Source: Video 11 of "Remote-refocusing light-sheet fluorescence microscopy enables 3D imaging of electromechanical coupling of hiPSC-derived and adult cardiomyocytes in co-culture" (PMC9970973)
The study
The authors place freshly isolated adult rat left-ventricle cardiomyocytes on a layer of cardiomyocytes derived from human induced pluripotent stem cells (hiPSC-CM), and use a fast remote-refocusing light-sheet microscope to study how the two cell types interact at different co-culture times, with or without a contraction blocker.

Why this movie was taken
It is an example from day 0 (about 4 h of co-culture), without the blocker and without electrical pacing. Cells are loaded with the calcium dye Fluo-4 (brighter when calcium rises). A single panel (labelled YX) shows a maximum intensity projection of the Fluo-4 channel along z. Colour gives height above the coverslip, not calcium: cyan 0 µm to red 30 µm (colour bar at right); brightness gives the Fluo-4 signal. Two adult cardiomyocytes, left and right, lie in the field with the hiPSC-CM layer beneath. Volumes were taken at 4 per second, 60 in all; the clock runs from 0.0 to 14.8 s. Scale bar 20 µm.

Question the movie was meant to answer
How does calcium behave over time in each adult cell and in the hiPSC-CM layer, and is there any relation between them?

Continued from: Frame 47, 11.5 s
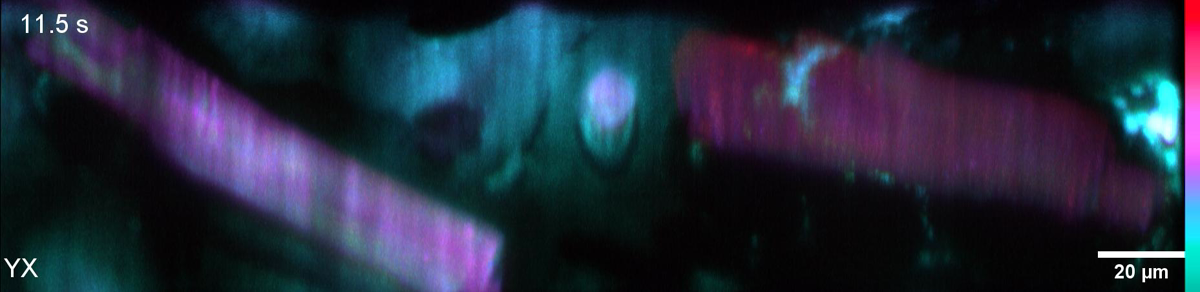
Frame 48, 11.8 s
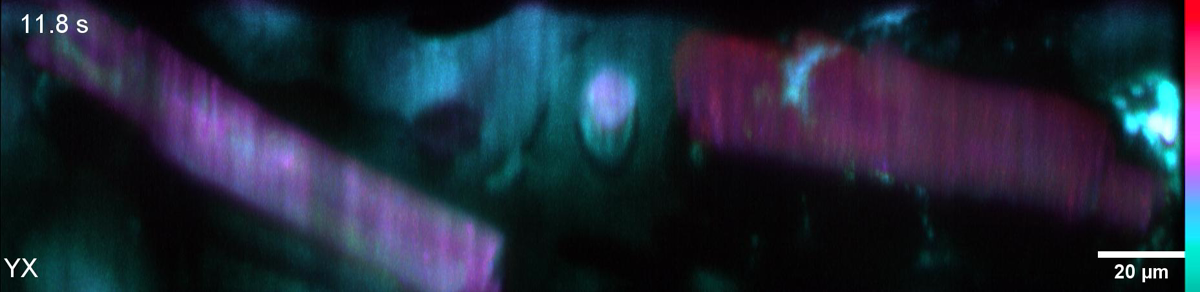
The left adult cell continues its uninterrupted clearance, and its near end, which had stayed among the brightest parts, now takes the largest share of the fall. Between 11.5 and 11.8 s, Fluo-4 drops by about 15% there and by about a tenth elsewhere, with no edge travelling through the cell, so SERCA and sodium-calcium exchange are still lowering calcium throughout. At 11.8 s a compact patch about 3 µm wide lights up mid-cell, the first probable spark seen in this cell since the transient. Some ryanodine receptors have therefore recovered, and the SR holds enough calcium to release locally.

The near end and the cell margin keep their positions as calcium falls, so relaxation is no more visible than shortening was. Firm attachment or weak force could explain this, but Fluo-4 cannot separate them.

The layer patch falls by about 7%, whereas the higher part of the rounded cell barely changes. The right adult remains in diastole, with a spark-like spot of its own at 11.8 s, so nearly 3 s of raised layer calcium has not recruited it.

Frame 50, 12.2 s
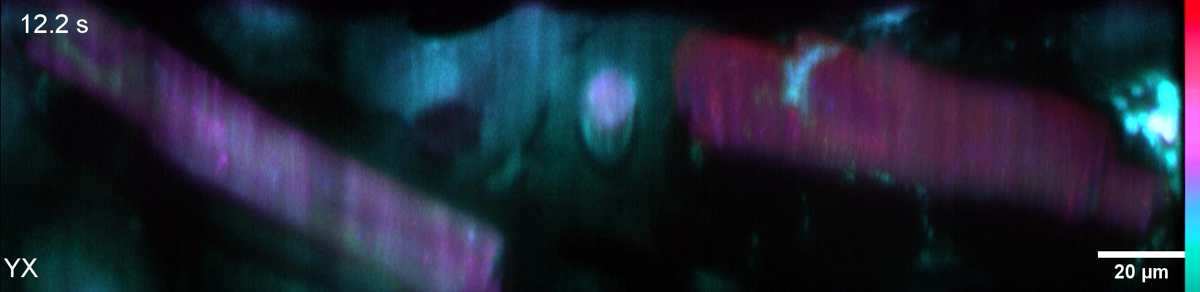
The left adult cell goes on firing single release sites while it continues to clear calcium, about 3 s after its upstroke. Fluo-4 falls further along the cell. The mid-cell spot of 11.8 s has gone by 12.0 s, when another lights about 5 µm away; at 12.2 s a compact spot about 2-3 µm wide, with a short tail, appears some 15 µm from the first, and a smaller one near the near end. The changing places suit independent openings of ryanodine receptor clusters. In paced cardiac myocytes, late sparks during the transient also depend on sites recovering from refractoriness (PMC5796647).

Falling cytosolic calcium makes sparks easier to see, so they may never have stopped completely. No spot has started a wave, and such leak probably slows recovery only slightly.

The layer patch and rounded cell both fade, the patch more in proportion to its rise. The right adult remains in diastole, and neither adult visibly shortens.

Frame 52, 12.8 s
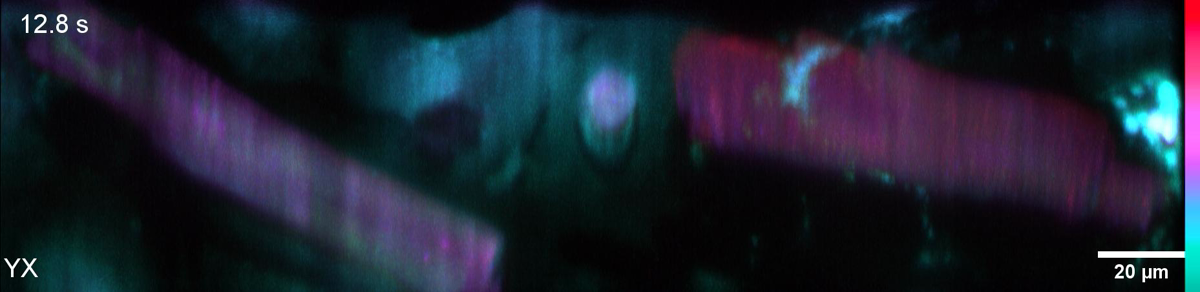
The left adult cell keeps clearing calcium while single release sites go on firing, nearly 4 s after its upstroke. The mid-cell spot seen at 12.2 s has gone by 12.5 s and leaves no wavefront, as expected of a spark that failed to ignite its neighbours. Small spots then appear near the near end, one at 12.5 s and another roughly 8 µm away at 12.8 s. Their changing positions suit independent openings of ryanodine receptor clusters better than one leaky site, though the faintest are close to noise.

Fluo-4 falls along the whole cell, by nearly a fifth mid-cell over half a second, so SERCA and sodium-calcium exchange still clearly outpace this leak. The low-lying strand toward the far end remains visible as its surroundings dim, which still fits either a nucleus or layer signal from beneath.

The layer patch and the rounded cell each lose about a tenth of their signal, so the rounded cell is now plainly recovering too. Within the patch, a rounded area beside the dim body stands out because it fades more slowly, as a nucleus would. The right adult remains in diastole, and neither adult visibly shortens.

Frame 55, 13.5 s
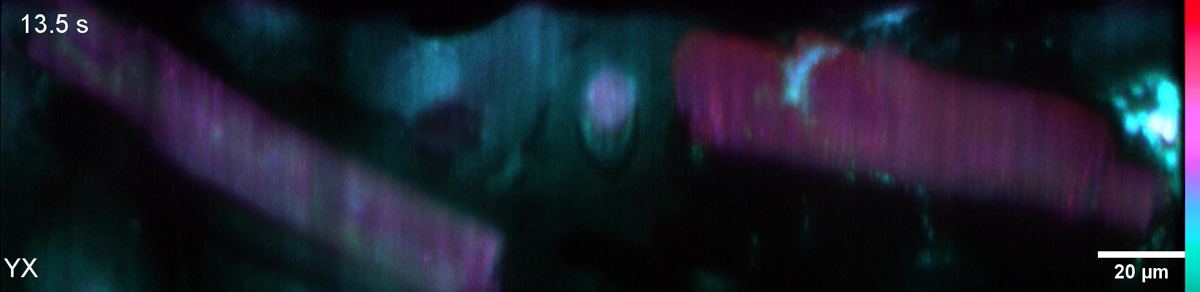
The left adult cell is almost back in diastole about 4.5 s after the upstroke: only a few per cent of its rise remains at 13.5 s. Its Fluo-4 falls along the whole visible length, by less in each volume, with no front and no second transient. Such uniform, slowing loss is what SERCA and sodium-calcium exchange would give as the calcium they act on runs down. Bleaching contributes little, since the right adult's signal does not fall.

Single release sites keep opening meanwhile. The near-end spot of 12.8 s has gone by 13.0 s, when a faint one appears mid-cell, and at 13.5 s a clearer spot lights roughly 20 µm farther toward the far end. None spreads, so SR release still fails to propagate between clusters.

In the layer, the patch keeps about a seventh of its rise, whereas the higher part of the rounded cell keeps nearly half. The layer thus recovers later than the adult, and unevenly. No local release recurs at the dim body. The right adult remains in diastole, and neither adult visibly shortens.

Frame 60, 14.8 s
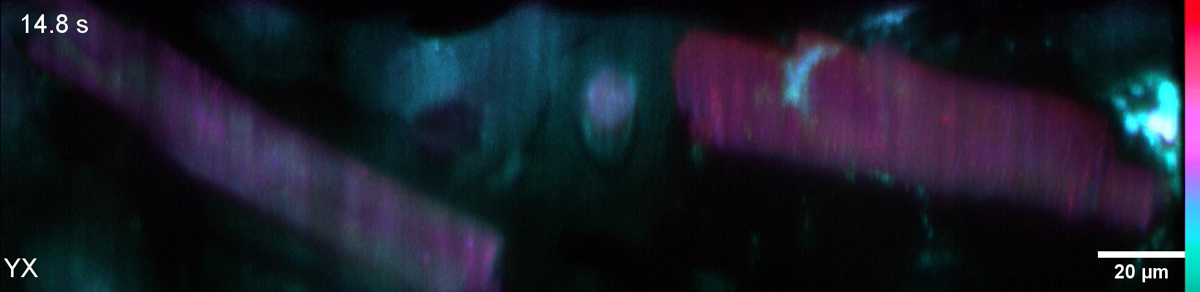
The left adult cell ends the movie practically at its diastolic level, nearly 6 s after its upstroke, with no second transient. Only 1-2% of its rise remains, so SERCA and sodium-calcium exchange have cleared the load despite continuing SR leak. Brief spots appear mid-cell at 13.8 s, then nearer the near end at 14.2 and 14.5 s; none spreads, so these probable sparks still fail to ignite a wave.

The right adult sparks too, with small spots toward its left end at 14.0 and, more clearly, 14.2 s. At 14.8 s one lights past mid-cell, at the site that fired at 4.5, 5.2 and 8.0 s. Its release sites still work, yet it never fires as a whole.

The layer is not fully recovered: the patch keeps about 8% of its rise, and the slow rounded areas, including the rounded cell, over a quarter. Apart from the rounded cell, those levels match the opening volumes, which were also falling, so the layer probably beat about 6 s before the movie began. Over the movie, then, layer and left adult shared one event, while the right adult stayed uncoupled. That suggests patchy early coupling, but a single coincidence, with its order unresolved, cannot prove it or show who led.

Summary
Adult rat ventricular cells normally release SR calcium throughout when an action potential opens L-type channels. Immature hiPSC-CMs, with few T-tubules, raise calcium more slowly and often pace themselves. Here both adults began in diastole, while the layer was still falling, probably from a beat about 6 s before the movie. A layer cell between the adults made three slow local releases, from 1.2 s (largest, peak 2.2 s), at 5.5-5.8 s (weak) and from 8.2 s (still spreading at 8.8 s). The first two excited neither adult. Spark-like spots 2-3 µm wide flashed in both adults from the first second; the left adult's became more frequent before its transient, and none became a wave. Between 8.8 and 9.0 s the left adult's calcium jumped along its whole visible length, too fast for one ordinary wave, while calcium began rising across the layer. The adult peaked by about 9.0-9.2 s, the layer patch near 9.8 s and the rounded layer cell at 10.0-10.5 s. By 14.8 s the left adult is practically back at rest; the patch keeps about 8% of its rise, and slow, perhaps nuclear, areas of the layer over a quarter. The right adult sparked but never fired as a whole, and neither adult visibly shortened.

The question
Partly answered. The left adult shows sparks, then one whole-cell transient with slow decay; the right adult shows only sparks (for example at 3.8, 4.8, 10.5 and 14.8 s). The layer shows three local releases and one broad, slower transient. The left adult and the layer are related by one shared onset (8.8 versus 9.0 s), with different peak times (9.0-10.5 s). This suggests electrical influence, but with one event it could be coincidence, and four volumes per second cannot show which fired first or by what route. The first two local releases triggered nothing; the third was in progress when the shared transient began. The right adult stayed at rest although layer cells at both its ends joined that transient (9.0-14.8 s).

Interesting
First, the left adult clears calcium with a time constant of about 1.0-1.2 s, against about 0.4 s in paced rat myocytes at room temperature (PMC6373492) and roughly 1.6 s in the layer patch here. Current from the layer may keep it depolarized, or it may be cool, overloaded or dye-buffered. The slowness is clear; the cause is uncertain. Compare voltage-dye recordings of paced adults with and without a layer, at controlled temperature.

Second, the right adult ignores layer activity although its sparks, several from one recurring site, show working release sites. In the companion side view of the same recording, the left adult lies down at the layer's level, while the right one rides on bright clumps several micrometres thick, with active layer seen close only at its ends. Poor contact is therefore plausible, with moderate confidence; inexcitability is the alternative. Field-stimulate it afterwards, then stain connexin 43 or test dye transfer.

Third, one layer cell released calcium locally at 1.2, 5.5 and 8.2 s, the last spreading just before the shared transient. It could be a pacemaker site, but I have low confidence: the first and largest release triggered nothing. The left adult also had several active sites at 8.8 s, so it could have led instead. Image faster and longer, and block ryanodine or IP3 receptors separately.

